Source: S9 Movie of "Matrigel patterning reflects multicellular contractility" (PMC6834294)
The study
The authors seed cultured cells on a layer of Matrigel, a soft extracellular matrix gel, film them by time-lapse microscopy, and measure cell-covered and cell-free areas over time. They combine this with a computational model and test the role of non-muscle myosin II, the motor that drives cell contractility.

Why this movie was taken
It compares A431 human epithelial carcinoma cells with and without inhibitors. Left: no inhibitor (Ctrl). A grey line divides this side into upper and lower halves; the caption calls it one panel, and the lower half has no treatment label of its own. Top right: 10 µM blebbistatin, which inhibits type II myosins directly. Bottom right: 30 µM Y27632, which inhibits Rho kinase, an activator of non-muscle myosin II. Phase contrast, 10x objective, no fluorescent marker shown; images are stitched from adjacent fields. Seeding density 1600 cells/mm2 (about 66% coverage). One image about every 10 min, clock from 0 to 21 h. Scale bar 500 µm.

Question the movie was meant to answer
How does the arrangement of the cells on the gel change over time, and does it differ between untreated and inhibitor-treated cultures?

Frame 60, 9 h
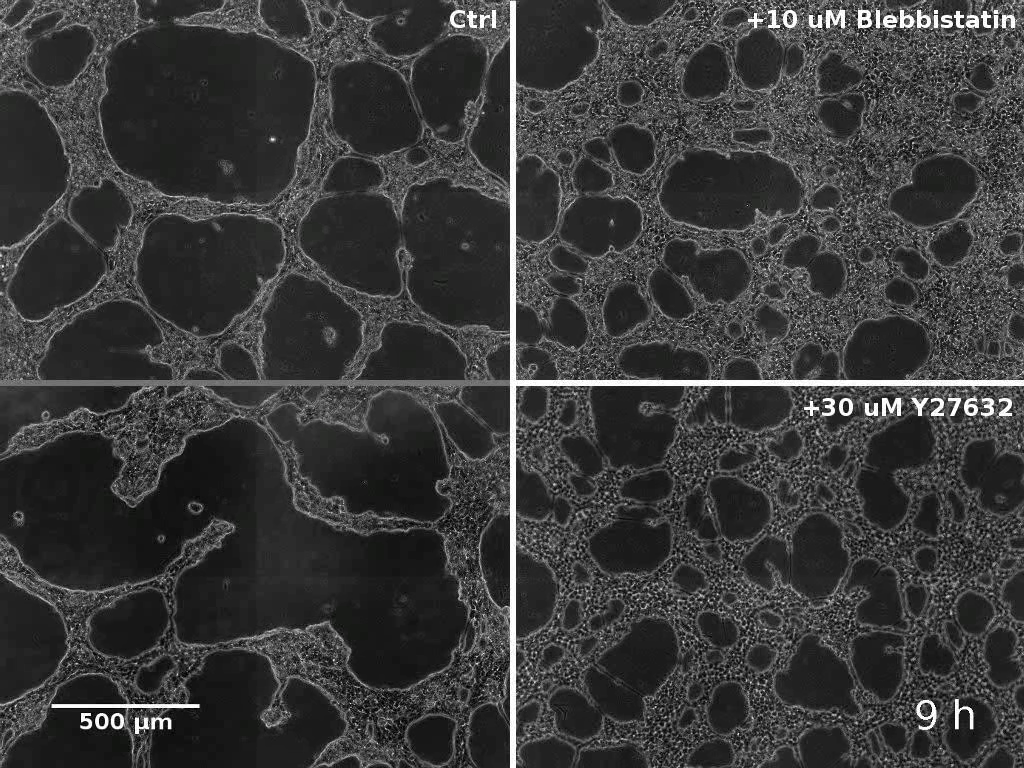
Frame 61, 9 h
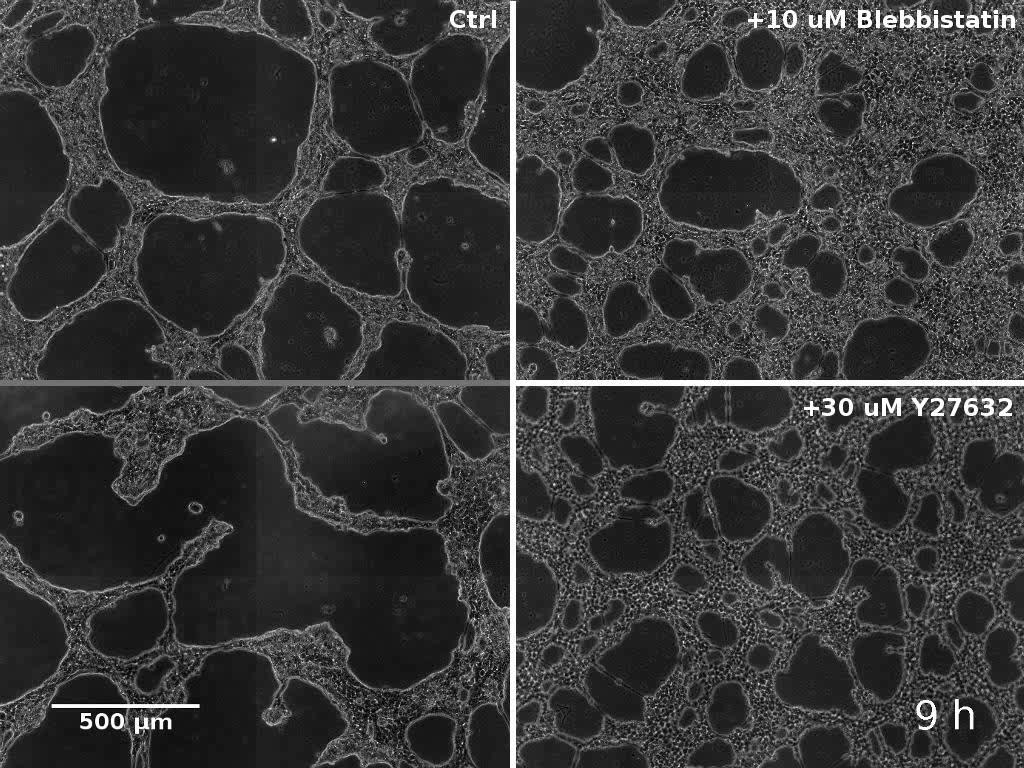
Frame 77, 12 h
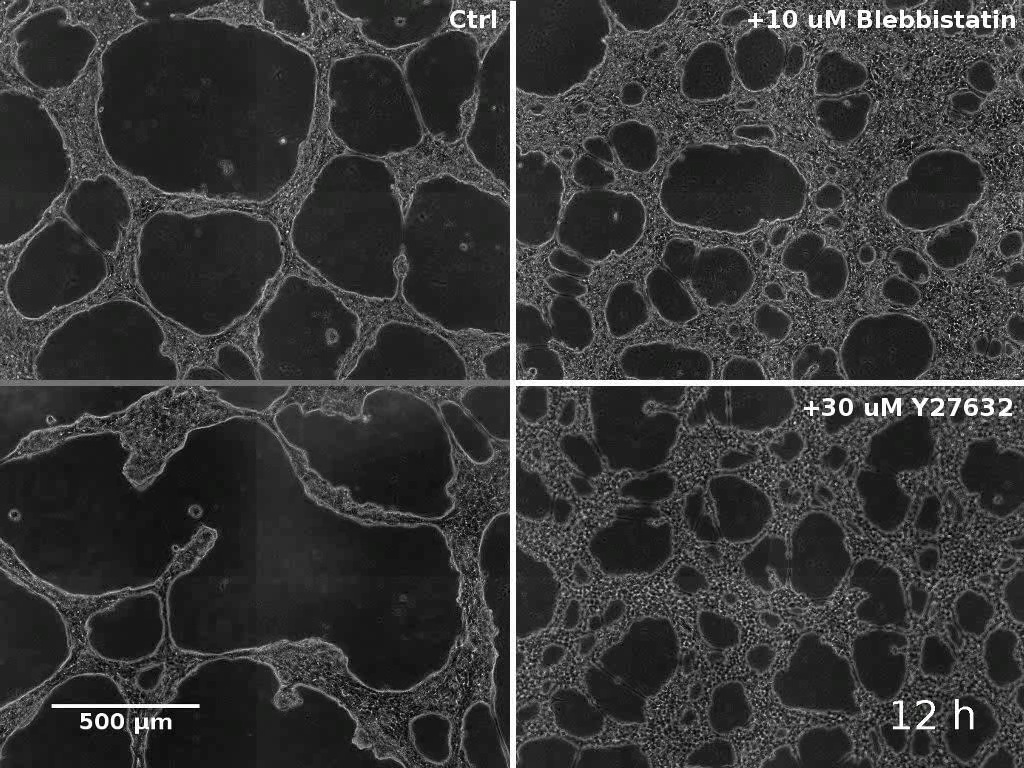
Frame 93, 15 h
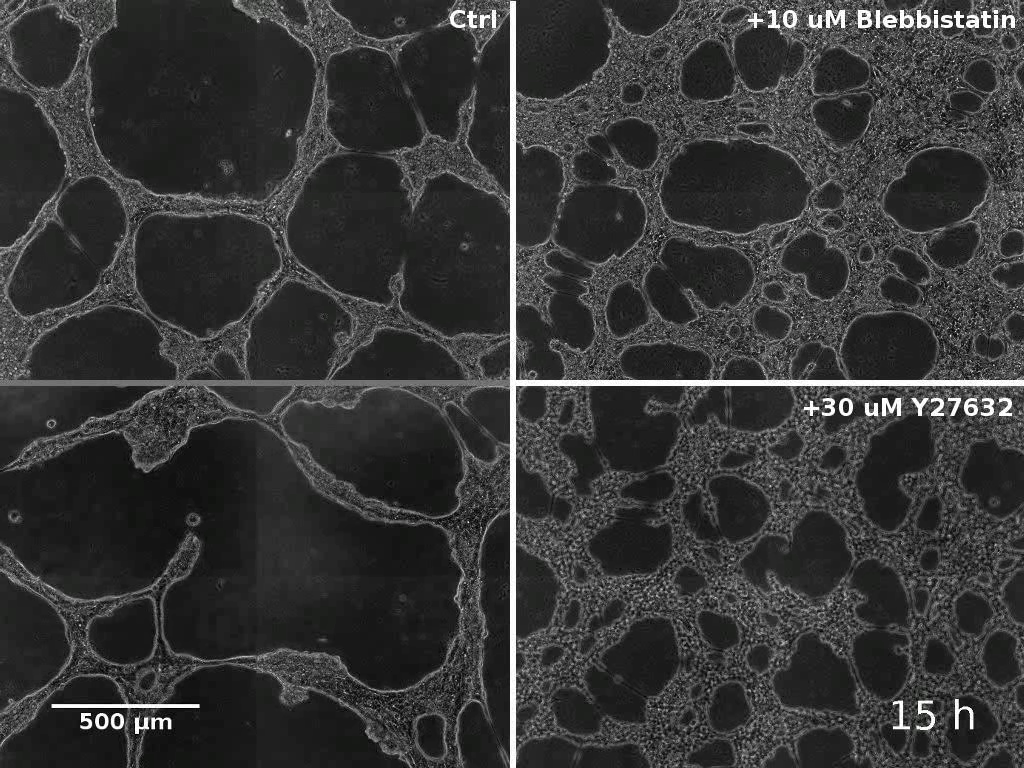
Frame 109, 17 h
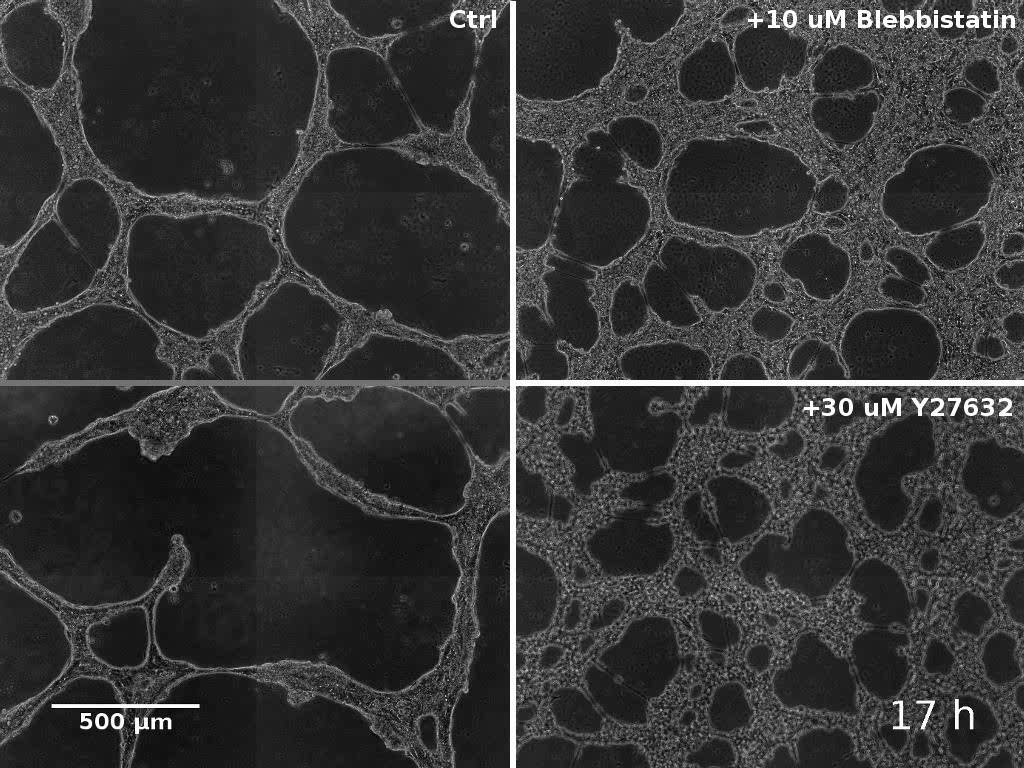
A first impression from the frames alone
Isolated round bodies stay still for hours, then move toward an approaching cord or gap margin shortly before they visibly touch it. Three bodies show the same sequence. Distances are read by eye from the close-ups, with an error of several µm. (1) The small body beside the free-ended cord shifts only about 20 µm from frame 37 to 63, then about 60 µm toward the cord's flank by frame 77. (2) The body beyond the cord tip barely moves from frame 37 to about 81, then drifts roughly 25 µm toward the tip by frame 92, while a dark space still separates them. (3) The body in the upper control gap is nearly still until about frame 81, then shifts about 20 µm toward the incoming margin by frame 88 and joins it. Other work shows that cells on compliant gels can sense or move with substrate deformed by neighbours. My inference is that gel near a tense edge is drawn inward and carries the bodies as passive tracers, or that single cells crawl up a strain gradient. Thin protrusions not resolved at 10x could also have made contact first.

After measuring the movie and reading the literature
Some stray cells speed up before joining cords
Three isolated round bodies on bare gel moved slowly for hours and then travelled 20 to 55 micrometres into a nearby band of cells, but debris around such bodies clearly moved with them in only one of six bodies that could be checked, so whether the gel carries them or they move themselves is unsettled.

The cause of this motion cannot be tested in these movies: there are no surface beads, no membrane label and no inert controls. The substitute, natural debris as a marker of the gel, came out mostly against a general gel-drag account.

When A431 cells tear their Matrigel layer into a network, a few round cells or clumps remain on bare gel. The motion described by the first reader is real for 3 of 3 named bodies. Body 1 moved about 19 µm in four hours, then about 55 µm toward the cord flank in under three. Body 2 drifted steadily, about 22 µm over frames 37-81, then 22 and 20 µm in frames 85-93 and 93-97. Body 3, seen at double resolution in S3, moved about 8 µm in frames 49-79 and 22 µm in frames 79-87. The floor is 1-2 µm. Much of body 3's earlier closing was the margin advancing.

It is not a general rule. Of five more bodies in the same S3 field, three sped up but none had been still; one kept its speed and one slowed first. Two objects 70-100 µm from margins hardly moved. None of three independent movies gave a clear repeat, one of them only viewed, and the inhibitor panels hold too few bodies.

Does the gel carry them? Six bodies had usable markers. Co-motion at the right time was clear for one: debris beside body 3 moved 16 and 22 µm with the body's 22 µm. It was partial for two, body D and body 2; body 2's debris moved mainly before the body did. For three (A, B, E) the surrounding ground was static while the bodies moved about 34-52 µm in 80 minutes. Even body 3 had earlier stayed put while debris slid about 28 µm past it. The static specks are fixed in the dish and not camera dust, but they may lie under a moving surface layer, so drag is weakened and not excluded.

I put passive drag as the main cause at about 40%, crawling at 25%, unseen protrusions at 25%; all of this is inference.

The paper already reports cells and gel moving together and plots feature paths in this field, one apparently ending on a body I tracked. PMC6478854 separated passive dragging from active attraction with surface beads. What remains new is a small description of slow-then-fast approach in one cell line and one experiment.

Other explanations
1. Active crawling up a strain, stiffness or chemical gradient, about 25%. For: A and B moved 46 and 52 µm in 8 frames (about 35-39 µm/h) past specks with median motion of 1 µm or less; body 3 lagged and then caught up with debris; strain-triggered active migration is known in macrophages (PMC6478854). Against: A431 is described as having low motility on plastic; no clear leading edge at 10x; speck depth unknown.
2. Unresolved protrusion or tether making contact first, about 25%. For: speed-up begins about 40-75 µm from the margin, overlapping the 50 µm protrusion reach assumed in the authors' model; a trailing speck moves with body E and a tethered body is visible in the lower control. Against: no link seen before touching for bodies 2 and 3; debris not attached to body 3 moved with it.
3. Release of an anchored body, contributor for body 3 only (rounds up and loses a lower debris tail near frames 79-81), about 10% as main cause. Untested.
4. Margin motion, drift or compression mistaken for body motion: rejected for the final steps (floor 1-2 µm), though most of body 3's earlier closing is margin motion.

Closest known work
Nearest opened: PMC6478854 (opened in part). Macrophages on collagen with surface beads are attracted to contracting fibroblasts; passive dragging is separated from active migration, with a displacement threshold of about 4 µm per 5 min. Same question, better test. Differs: fibrillar collagen, macrophages, single force sources.
PMC6834294 (source, opened): same gel co-movement in the same field (Fig 1C); no approach kinetics, no body-versus-gel comparison.
PMC12074657 (opened in part): models in which endothelial cells move up self-made strain gradients, compared with Matrigel time-lapse; not isolated bodies.
PMC2711623 (search abstract only): cells on strain-stiffening fibrin respond to neighbours hundreds of µm away.
PMC6327038 (search abstract only): force-driven matrix reorganisation in network assembly.
Left as new: only the description of slow-then-fast approach of isolated A431 bodies on Matrigel, and the finding that bodies and nearby markers sometimes move together and sometimes do not.

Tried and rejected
Pooling all S3 specks by margin distance gave about zero median motion toward margins; this goes against general gel inflow, though mixed depths, 1-px quantisation and false matches weaken it. Automatic tracking of all bodies by distance gave median toward-margin motion of 0-1.5 µm per 6 frames in S3 and 8.9 µm at 20-40 µm in the lower control, so no general pull on every nearby body. Between keyframes, 41-77% of matched specks stayed within 2.5 µm. Camera dust: cross-tile correlation at most 0.11 against 0.58 in the positive control, rejected. Other debris near the cord moved little or not toward body 2's tip late on. S4 and S10 tracking gave no clear case. Contact times are by eye because segmentation merges bodies with the network early.

